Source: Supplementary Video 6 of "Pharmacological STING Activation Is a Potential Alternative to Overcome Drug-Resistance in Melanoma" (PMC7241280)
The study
The authors treat cultured human melanoma cells with diABZI, a small-molecule agonist of the innate immune protein STING, alone or together with the BRAF inhibitors dabrafenib or vemurafenib, and test how the cells respond.

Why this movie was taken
It is one of six live-imaging conditions (untreated, each drug alone, and diABZI with each BRAF inhibitor). This one shows C32 cells, which carry a BRAF V600 mutation and are described as moderately resistant to BRAF inhibitors, given vemurafenib plus diABZI (stated doses 31 nM and 21 nM). Cells were seeded in an 8-well chamber slide a day before the drugs were added. Single panel, greyscale, apparently transmitted light; no fluorescent marker is described. 10X magnification, one image every 20 min for about 24 h after treatment. No clock or scale bar is visible in the frames shown.

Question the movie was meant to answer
How do the number, shape and behaviour of the cells develop over 24 h under the combined treatment?

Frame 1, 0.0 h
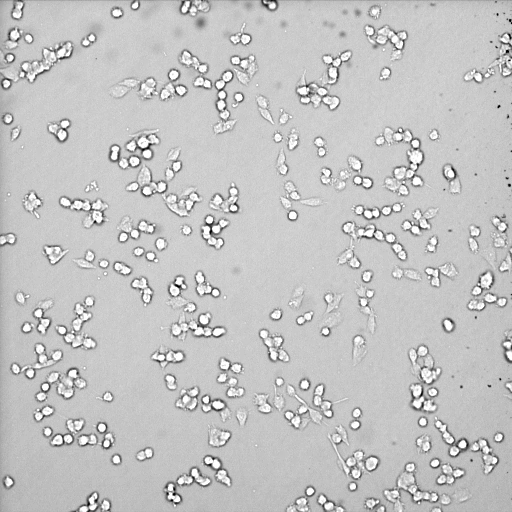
These C32 melanoma cells carry a BRAF V600 mutation, which keeps BRAF signalling through MEK and ERK without a growth-factor cue and so sustains division and survival. Vemurafenib blocks the mutant kinase; in other sensitive melanoma lines this causes G1 arrest and sometimes apoptosis, but C32 is moderately resistant. diABZI acts on STING, an ER membrane protein that normally responds to cGAMP made when DNA appears in the cytosol. Activated STING moves to the Golgi and recruits TBK1, switching on IRF3 and NF-κB, and in some cells it promotes death. STING signalling is impaired in many human melanoma lines, often by promoter methylation (PMC10033671), so a response here is not assured. Neither pathway is labelled, so cell number, shape and survival must stand in for them.

At the start, most cells are rounded and highly refractile, gathered in short chains and clumps with bare substrate between them. A minority have flattened into spindles or sent out thin processes, so the surface does support adhesion. Rounding alone cannot separate weakly spread, mitotic and dying cells. Untreated C32 cells in the paper's control movie are almost all flat at this point, so this is not simply how the line sits a day after seeding. An immediate effect of the drugs or vehicle, or a rougher start in this well, would fit; cells given vemurafenib alone, and to a lesser degree diABZI alone, also begin partly rounded.

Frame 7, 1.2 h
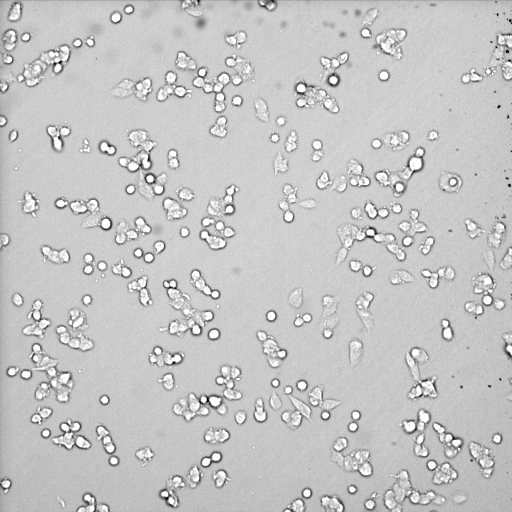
The melanoma cells are pulling in their thin processes and building contact with neighbours instead. Several long processes and spindle tips shorten, some within the first 20 minutes, while loose chains and strings of round cells condense into compact islets over the rest of the hour. Within these islets the cells look less refractile and their borders blur, so they are probably flattening against each other through adhesion and actomyosin contraction; about a quarter of the bright, round bodies are lost by 1.2 h. Many single cells stay round and bright. On the right, a spread cell has broadened into a disc with a round cell on or inside it; one focal plane cannot tell overlap from engulfment.

Small knobs stud some islet edges, perhaps blebs or short protrusions, but I see no clear wave of lysis or division. ERK signalling can fall within an hour of BRAF inhibition, yet STING-driven gene expression usually needs longer. The untreated cells are already flat at this time and do not settle like this, so these cells are recovering from a rounded start that the control lacks, whatever caused it.

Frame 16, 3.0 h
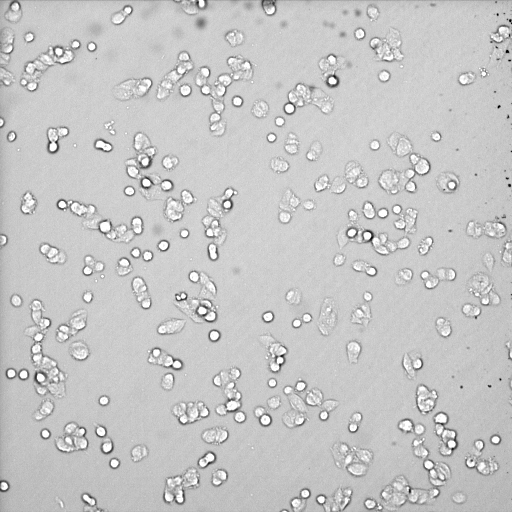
Many C32 cells are now gaining adhesion, and this goes beyond the condensation into islets seen earlier. Cells at islet edges flatten into low-contrast sheets, and many of the knobs smooth out, so those knobs were more likely transient protrusions of spreading cells than death blebs. Islets also exchange members: by 1.6 h a cell left of centre has separated from its chain and then widens into a disc, and by about 2.4 h another has left a central clump as a smooth spindle. Elsewhere, several spindles shorten into ovals or discs, probably as adhesion and cortical tension are redistributed around their edges.

Many single round cells still barely spread, suggesting weak attachment or reduced viability. The round body on the broad disc at right persists, so the pairing is stable, though engulfment remains unproven. I see no wave of lysis and no convincing division. The drug pair has therefore not blocked spreading by 3 h, but without the untreated cells its effect on the rate is unknown.

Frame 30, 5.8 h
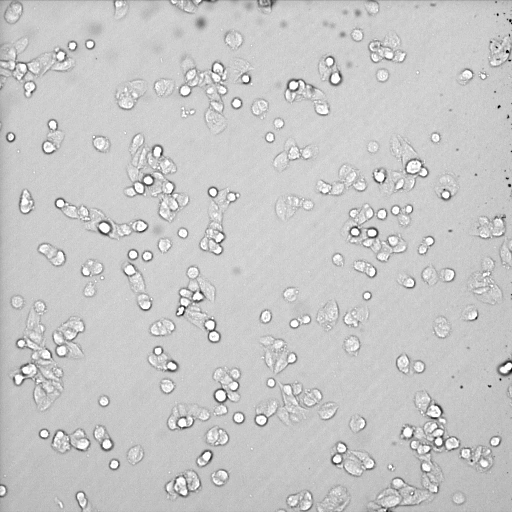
The C32 cells keep consolidating their adhesion, and migration now reshapes the islets. Chains flatten into elongated cells lying side by side. At left, a discoid cell contracts around 4 h and joins the neighbouring islet, while a small cluster links to the end of a three-cell chain by 5.4 h. Such movement needs working actin and adhesion turnover, so neither has been shut down.

Some late round cells were slow rather than inviable, contrary to my earlier suspicion: a refractile pair at upper left flattens into one broad patch, and several singles lose their bright rims. Others stay round.

Between 4.0 and 4.4 h a flat cell in the right-hand islet rounds up abruptly into a bright sphere, and by 5.8 h its surface looks knobbly. It has not divided in more than an hour. This could be a slow mitosis or early death; no daughters or fragments settle it yet. Dark, irregular bodies on a central islet persist, probably a dying cell. On the broad disc, the round body has moved to the rim, which favours overlap over engulfment. Widespread killing is not evident.

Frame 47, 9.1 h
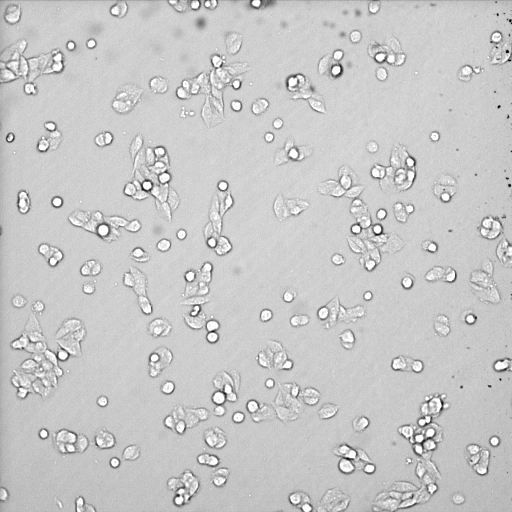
The C32 islets now behave as moving, shape-changing groups. Many edge cells have drawn out into pointed, closely apposed forms, and a fan-shaped cell has joined the upper central islet. Two lone round cells touch by 8.1 h, and one then begins to flatten. Adhesion and actomyosin traction therefore remain active. In the left-centre islet, traction probably helps split it: the lower cell pulls away as a crescent, carrying the dark bodies.

Single-cell fates also begin to diverge. At the far left, a lone round cell starts blebbing by about 6 h, breaks into a rosette of small bodies until 8.1 h, then shrinks within 20 minutes to a small, dark body, very probably apoptosis. Near lower right, a clump has contracted and is ringed by blebs, consistent with early death. The knobbly right-hand islet cell instead loses its bright rim by 6.7 h and lies flat again as one granular disc, so its blebbing was reversible and it did not divide.

In the small cluster left of the lower-right clump, a flat cell rounds between 8.7 and 9.1 h into a sphere about a third wider than most, the size expected of a mitotic cell. At upper left, the patch that formed from a merged pair shows two cells again, so overlap explains it without division.

Deaths remain sporadic and cannot be assigned to STING, BRAF inhibition or background loss.

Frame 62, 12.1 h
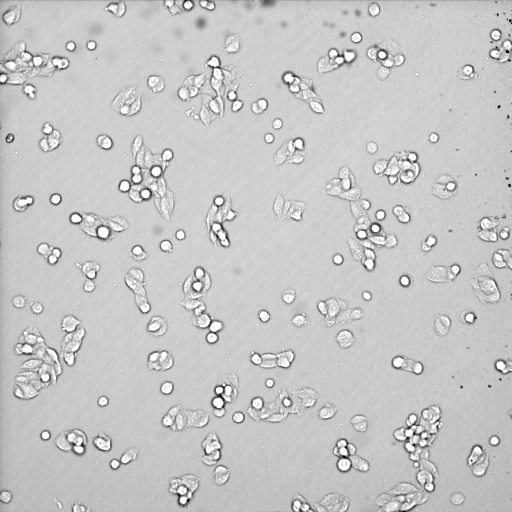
The C32 islets keep remodelling, but contraction and rounding now offset spreading in several of them. At lower left, the large islet's cells become lens-shaped and side by side, and a three-cell cluster below centre draws into a row by about 11 h, so adhesion and traction persist. Elsewhere, the right-hand islet contracts into a lumpy mass, and the lower end of the central chain abruptly becomes compact and dark-edged after 11.5 h, consistent with early death or loss of adhesion.

The large sphere in the cluster left of the lower-right clump stays round from 9.1 to 12.1 h, and from about 11 h a bar crosses its middle, as aligned chromosomes would. It is probably in mitosis, and a long one: spheres in the untreated control typically split within an hour. Two islet-edge cells at left also round up, by 9.7 and 10.7 h, and stay undivided at 12.1 h; mitotic delay, detachment or dying would all fit. In the upper of these islets, two bodies seen together at 10.1 h merge and part again by 12.1 h, so overlap is at least as likely as division.

The left-centre crescent never separated fully: it rejoins the string of cells. The lower-right clump has lost much of its bleb fringe but holds many round bodies, so rounded cells and apoptotic fragments remain indistinguishable. Mass killing is still not visible.

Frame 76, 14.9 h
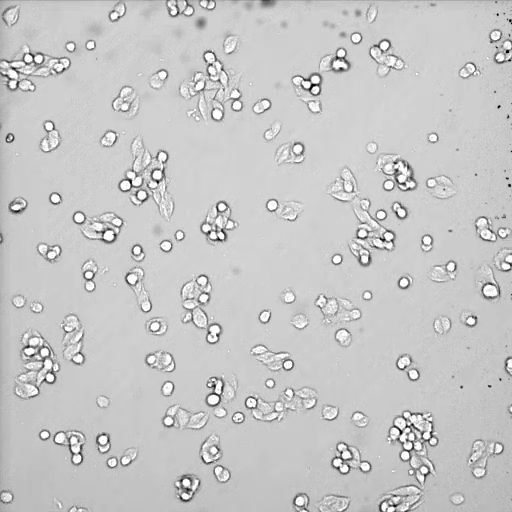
A C32 cell divides here, although rounding and contraction are gaining ground in most islets. In the small cluster left of the lower-right clump, the large sphere that rounded at 9.1 h splits between 12.5 and 12.9 h into two equal spheres whose combined volume about matches the parent. So this cell can complete mitosis under both drugs, but after roughly 3.7 h; the daughters are still round at 14.9 h.

In the upper central islet, cells at one end retract by 13.1 h and form a knot of round bodies. Beside a small central islet, a spindle becomes a bright sphere by 13.1 h and remains undivided at 14.9 h; prolonged mitosis, lost adhesion or dying all remain possible. On the right, one of two overlapping cells rounds into a large sphere by 14.9 h while its partner stays flat, a fresher mitotic candidate.

The right-hand islet compacts, then resolves into a flattened cell beside a dark-edged, lumpy mass; with a similar mass near the top, it probably reflects failing cells. The lower end of the central chain now shows separate, refractile round bodies, favouring rounding over the early death I raised.

Meanwhile a lone round cell elongates and joins its neighbour, so spreading machinery persists.

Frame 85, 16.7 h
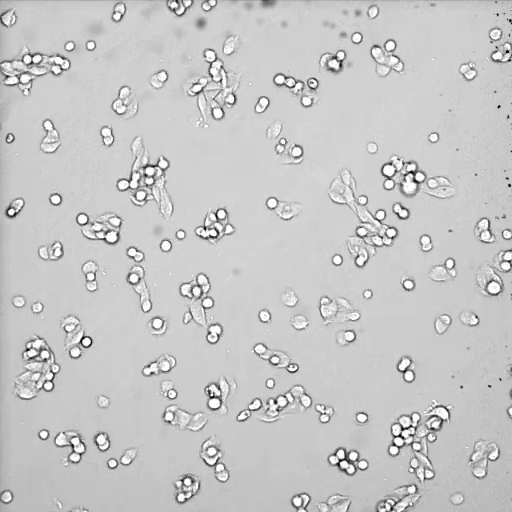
The balance in the C32 islets shifts further toward lost adhesion, and several cells now seem to be dying. In the right-hand islet, the cell that had flattened beside the lumpy mass rounds by 15.5 h, and the mass loosens into separate spheres. The small cluster left of the lower-right clump also gives up its spread parts for refractile balls, so cells probably retract their substrate contacts. The two daughters in it are still round about 4 h after dividing, whereas daughters in the untreated control usually begin to re-spread within an hour or so.

Near the upper centre, a flattened cell beside a round one contracts and resolves by 16.7 h into small, unequal bodies, more like apoptotic fragmentation than division. Below centre, a smooth disc breaks into several lobes around 16.3 h, probably similarly.

On the right, the large sphere sits over its flat partner and has not divided in two hours. Elsewhere, spindles persist and a few discs flatten. Loss is uneven, and its cause remains unassigned.

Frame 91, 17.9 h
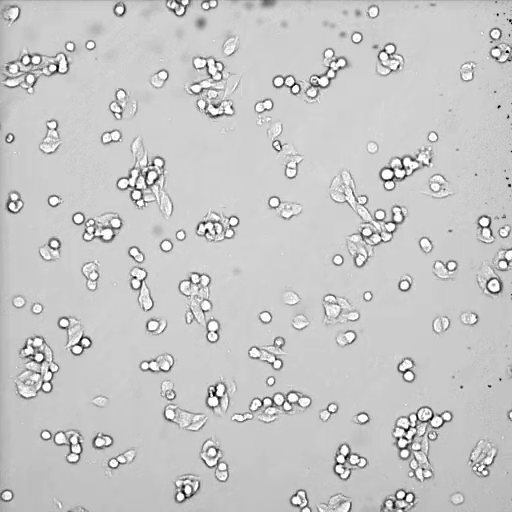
Rounding spreads further through the C32 islets, but the cells show that blebbing and lobing are not always terminal here. In the upper central islet, a long process retracts by about 17.7 h and its end contracts into a dense knot. Spread cells at the top of the lower-right clump and at the bottom edge also draw up into spheres by 17.3 h, probably as cortical tension overcomes weakening adhesions.

Near the upper centre, the fragmented cell condenses into one small dark body, supporting apoptosis. The right-hand islet's outer end becomes a bubbly mass, and at far lower right small vesicle-like bodies edge an islet, both probably dying cells.

Conversely, the lumpy mass near the top separates into smooth spheres that join a neighbouring chain, and the lobed cell below centre resolves into a smooth pair, so I called failure too early in both. A few discs elongate, so spreading continues.

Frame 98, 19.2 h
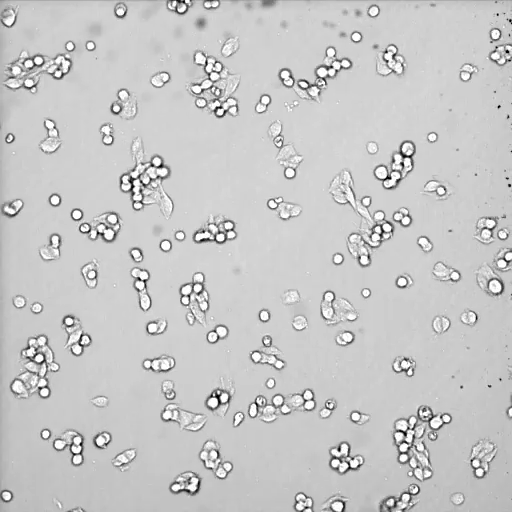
The C32 cells keep giving up spread contacts, and some rounded cells now show signs of failing viability. In the central islet, flattened parts contract into packed spheres by 18.6 h, and the lower end of the right-central chain tightens similarly by 19.2 h, probably as cortical tension overcomes adhesion. Just right of centre, a smooth round cell beside a flat patch abruptly becomes lobed at 19.0 h, then appears as a sphere with a small attached body, more like blebbing than division. Several spheres below centre turn from smooth and refractile to granular, suggesting late apoptosis or membrane damage, though no viability dye tests this.

The bubbly end of the right-hand islet gathers into a large sphere, and the vesicle-like bodies at far lower right give way to smooth spheres, so my dying calls there were premature. Near the top, a chain cell spreads into a pointed form by 18.6 h; adhesion machinery therefore still works in some cells. I see no convincing division, and the drugs' contribution remains unknown.

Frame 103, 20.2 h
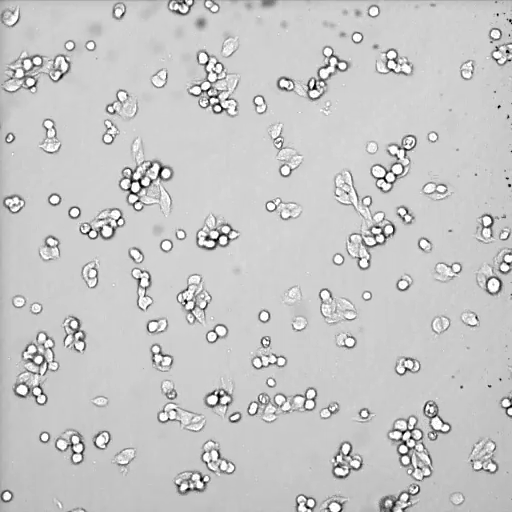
The C32 cells switch between spread and rounded states rather than moving steadily toward detachment. In the central islet, cells that had contracted now send out broad, pointed protrusions, so that contraction did not end their ability to spread. A sphere with a flat skirt below centre draws out thin processes on both sides by 20.2 h, and a pair at upper left merges into one pointed outline. Actin assembly and adhesion therefore still work in these cells.

Other cells move the opposite way. The chain cell near the top that had gained a pointed form pulls up into a sphere by 20.0 h and the chain beside it parts, so its spreading was brief. The flat part of a row below centre also gives way to spheres.

In the right-hand islet, the large sphere turns granular, and the round cells below it shrink and darken by 20.2 h, probably early death. I see no convincing division or mass lysis.

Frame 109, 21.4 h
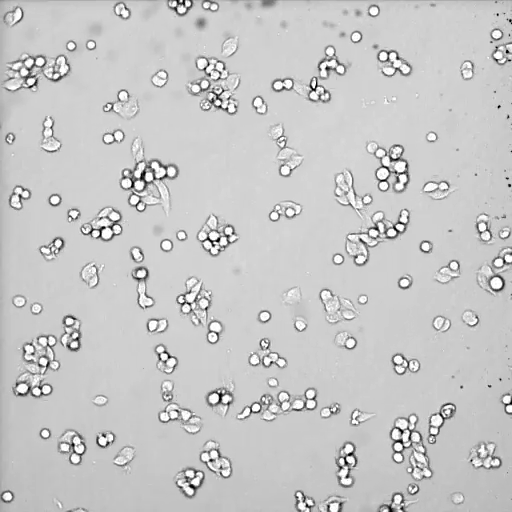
Contraction gains over spreading again in the C32 islets, and a few cells look close to death. The lone cell just left of the left-centre islet is the one that rounded on that islet's edge by 10.7 h and later detached; it has not divided in over 10 h. Its smooth outline turns knobbly at 21.0 h and is smaller, with a fragment beside it, by 21.4 h. This fits apoptotic blebbing, driven by cortical contraction, although earlier lobed cells recovered. Below it, a flat patch carrying round cells shrinks into a string of small, uneven bodies, possibly a second death. Islets near the top and at lower right also exchange flat areas for spheres, probably by losing substrate contacts.

The remodelling remains reversible elsewhere. At far left, a lobed cluster stretches into a smooth elongated form by 20.6 h, then contracts again. Below centre, the cell that drew out two processes now tapers mainly to one side, so it can still polarise.

The darkened cells below the right-hand islet now appear as refractile spheres touching the neighbouring chain, so my early-death call there was probably wrong. No division is convincing.

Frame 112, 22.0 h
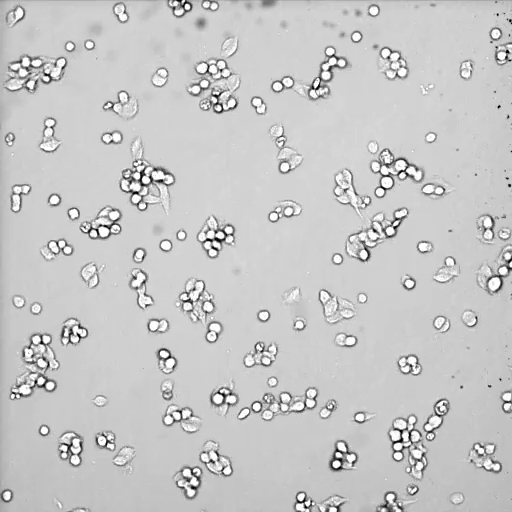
The C32 cells' surface blebbing again proves reversible. The lone cell left of the left-centre islet becomes star-shaped at 21.6 h, then is smooth and refractile by 22.0 h, close to its former size. Its cortex probably detached from the membrane in places and then reassembled, so my apoptotic reading was wrong, at least so far. Below it, the string of uneven bodies opens into smooth spheres beside a flat patch, which also undoes the second death call. An islet further down at left spreads a flat edge again.

Cell contacts keep shifting too. The right-hand islet pulls into a looser, branched chain while its granular sphere persists, and near the top two clusters link into one. Contraction continues elsewhere: the tapered cell below centre rounds up, keeping only a thin tail, and a row above it compacts.

Small bodies now edge the large lower-left islet, possibly blebs or fragments. Actin and adhesion dynamics therefore persist at 22 h, with no mass lysis or convincing division.

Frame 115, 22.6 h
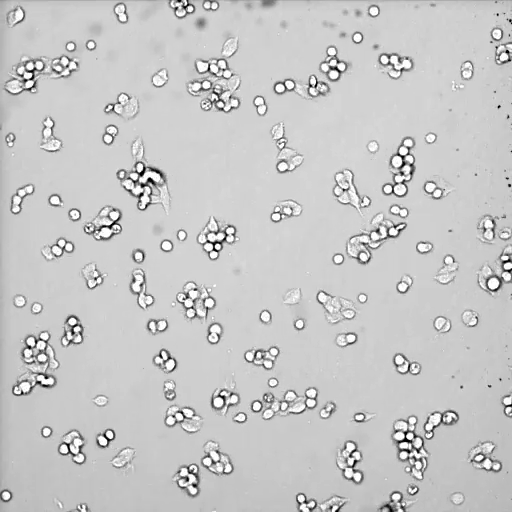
The C32 cells still exchange rounding for spreading, and the islets deform as linked groups. The upper-left islet loses flat area by 22.4 h and draws into two knots of spheres joined by a thin bridge, so contraction probably pulls on contacts that have not yet parted. The right-hand islet gathers from branches into a column by 22.4 h. Below it, two spheres stand apart by 22.6 h, probably released from the tip of the neighbouring chain.

Spreading continues elsewhere: a dark, compact cluster near the bottom extends a flat skirt by 22.6 h, and the far lower-right islet widens a thin edge. At lower left, a small lobed cluster resolves into two smooth spheres, more simply explained by bleb retraction or regrouping than division.

The small bodies at the end of the large lower-left islet gather into one small sphere that stays attached to its larger neighbour by 22.6 h. They were therefore probably one blebbing cell or a large bleb rather than scattered fragments. The lone cell that blebbed beside the left-centre islet stays round but now shows a dark spot inside, so its recovery may be incomplete. The right-hand granular sphere cannot be picked out, so its fate is unresolved. I see no mass lysis.

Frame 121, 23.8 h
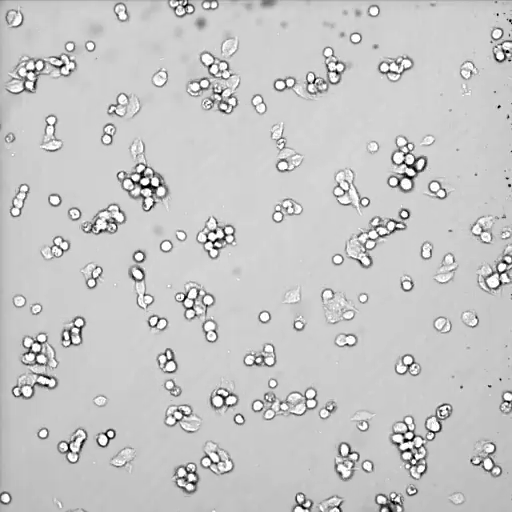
The C32 cells keep trading spread shape for rounding at almost 24 h, without settling into either. In the left-centre islet, the long process shortens to a stub and the flat parts draw into packed spheres by about 23.4 h, probably as cortical tension overcomes adhesion. The right-hand column nearly parts into two groups at 23.4 h, still bridged by a flat cell, then compacts into one clump by 23.8 h, so its contacts transmit tension without failing.

Elsewhere cells gain adhesion: just right of centre, a cluster flattens into a broad patch, and beside the right-hand islet a lone round cell becomes pointed. The tapered cell below centre now resolves into a flat lens with a sphere at its edge, so I probably mistook two overlapping cells for one.

A few granular spheres remain, consistent with sporadic death. I see no mass lysis or convincing division; crediting either drug still needs the controls.

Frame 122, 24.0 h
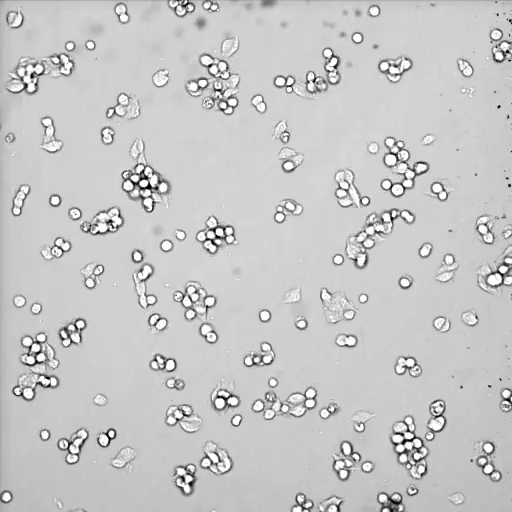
The C32 cells end the movie still remodelling, and their contractions remain short-lived. The right-hand islet opens from its tight clump into a loose, branched chain of mostly round cells, so the compaction at 23.8 h was a passing pulse. Tension probably relaxed while cell contacts held. In the neighbouring chain, the pointed end cell is replaced by a rounded doublet where a lone sphere lay close by, probably by rounding up and touching it, while the middle of the chain flattens. Above centre, the small dark remnant of the cell that broke up at about 17 h moves off the flat cells below and stays against the cell above, so it is probably a corpse carried along by its neighbours. On the broad patch right of centre, the round cell at its corner becomes pointed, showing that spreading continues.

At 24 h, rounded bodies are about as numerous as at the start and mostly clustered, a minority of cells are spread, and a few are granular and perhaps dying. I see no mass lysis, and the split at 12.5–12.9 h remains the only convincing division. Untreated C32 cells spread well and divide repeatedly in the same period, so weak spreading and slow cycling are not simply this line's habit. Division and spreading are restrained here, but one field per condition cannot say how much each drug contributes.

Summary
Vemurafenib blocks the BRAF V600 growth signal, while diABZI directly activates STING. Neither pathway is labelled, so adhesion and shape are indirect readouts.

The C32 cells start mostly round, in loose chains, unlike the untreated cells, which are flat from their first frame. Over the first 4–6 h about half of the bright, round bodies disappear (roughly 150 to 75) as cells condense into islets and flatten, probably as integrin adhesion and actin-driven spreading outpace cortical contraction. Pointed and fan-shaped cells make this spread state plain at 9.1 h.

Rounding creeps up from about 9 h and becomes obvious after 12 h; by the end round bodies are again as many as at the start (about 155). Covered area falls from about 34% to 25%. The shift is not one-way: between 20 and 24 h some clusters re-extend processes and blebbed cells become smooth again, so several of my earlier death calls were wrong.

One cell clearly divides, at 12.5–12.9 h, after about 3.7 h rounded. A few cells die, most clearly a far-left cell that blebs from about 6 h and is a small dark body by 8.3 h. I saw no mass lysis.

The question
The movie answers shape and behaviour fairly well: rounded cells (0.0 h) form flattened islets (9.1 h), then return to round, clustered forms with continuing local spreading (17.9, 21.4 and 24.0 h).

It answers number only partly. Clumped cells overlap, so I have no total count, but there is no expansion. A search for spheres splitting in two leaves one convincing case here, about 20 each in the untreated and dabrafenib-alone movies, and only one or two candidates in each of the other three. It misses divisions inside clusters, and there is one field per condition.

The late rounding is not special to this pair. It also occurs, with more dark, mottled spheres, with vemurafenib alone and with dabrafenib plus diABZI; diABZI alone shows it later and more weakly. The movies therefore do not show that this combination outperforms vemurafenib.

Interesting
1. The cells spread, then round up again. Untreated and dabrafenib-treated cells stay flat and keep dividing, which argues against medium or imaging stress common to all wells. Delayed loss of adhesion or raised contractility is possible; I am confident of the sequence, not the cause. The rounded start of this well also lacks an explanation. Test: replicate wells, imaging before drug addition, STING knockout and ROCK inhibition.

2. The dividing cell stayed rounded about 3.7 h, against under an hour typically in the untreated movie, and its daughters were still round 4 h later, where untreated daughters usually begin to re-spread in about 1 h. Slow mitosis and weak re-adhesion are both possible; it is one cell. Another large sphere, at the right edge, rounds by 14.9 h and is still undivided at 22 h. Test: histone-labelled cells and an ERK reporter across all six conditions.

3. Some late spheres turn mottled yet persist: one on top of the lower-right clump changes between 17.9 and 19.0 h and is still there at 24.0 h. This could be secondary necrosis, vacuolation or slow apoptosis; my confidence is moderate. Test: annexin V, propidium iodide and a caspase-3/7 reporter, with and without a caspase inhibitor.

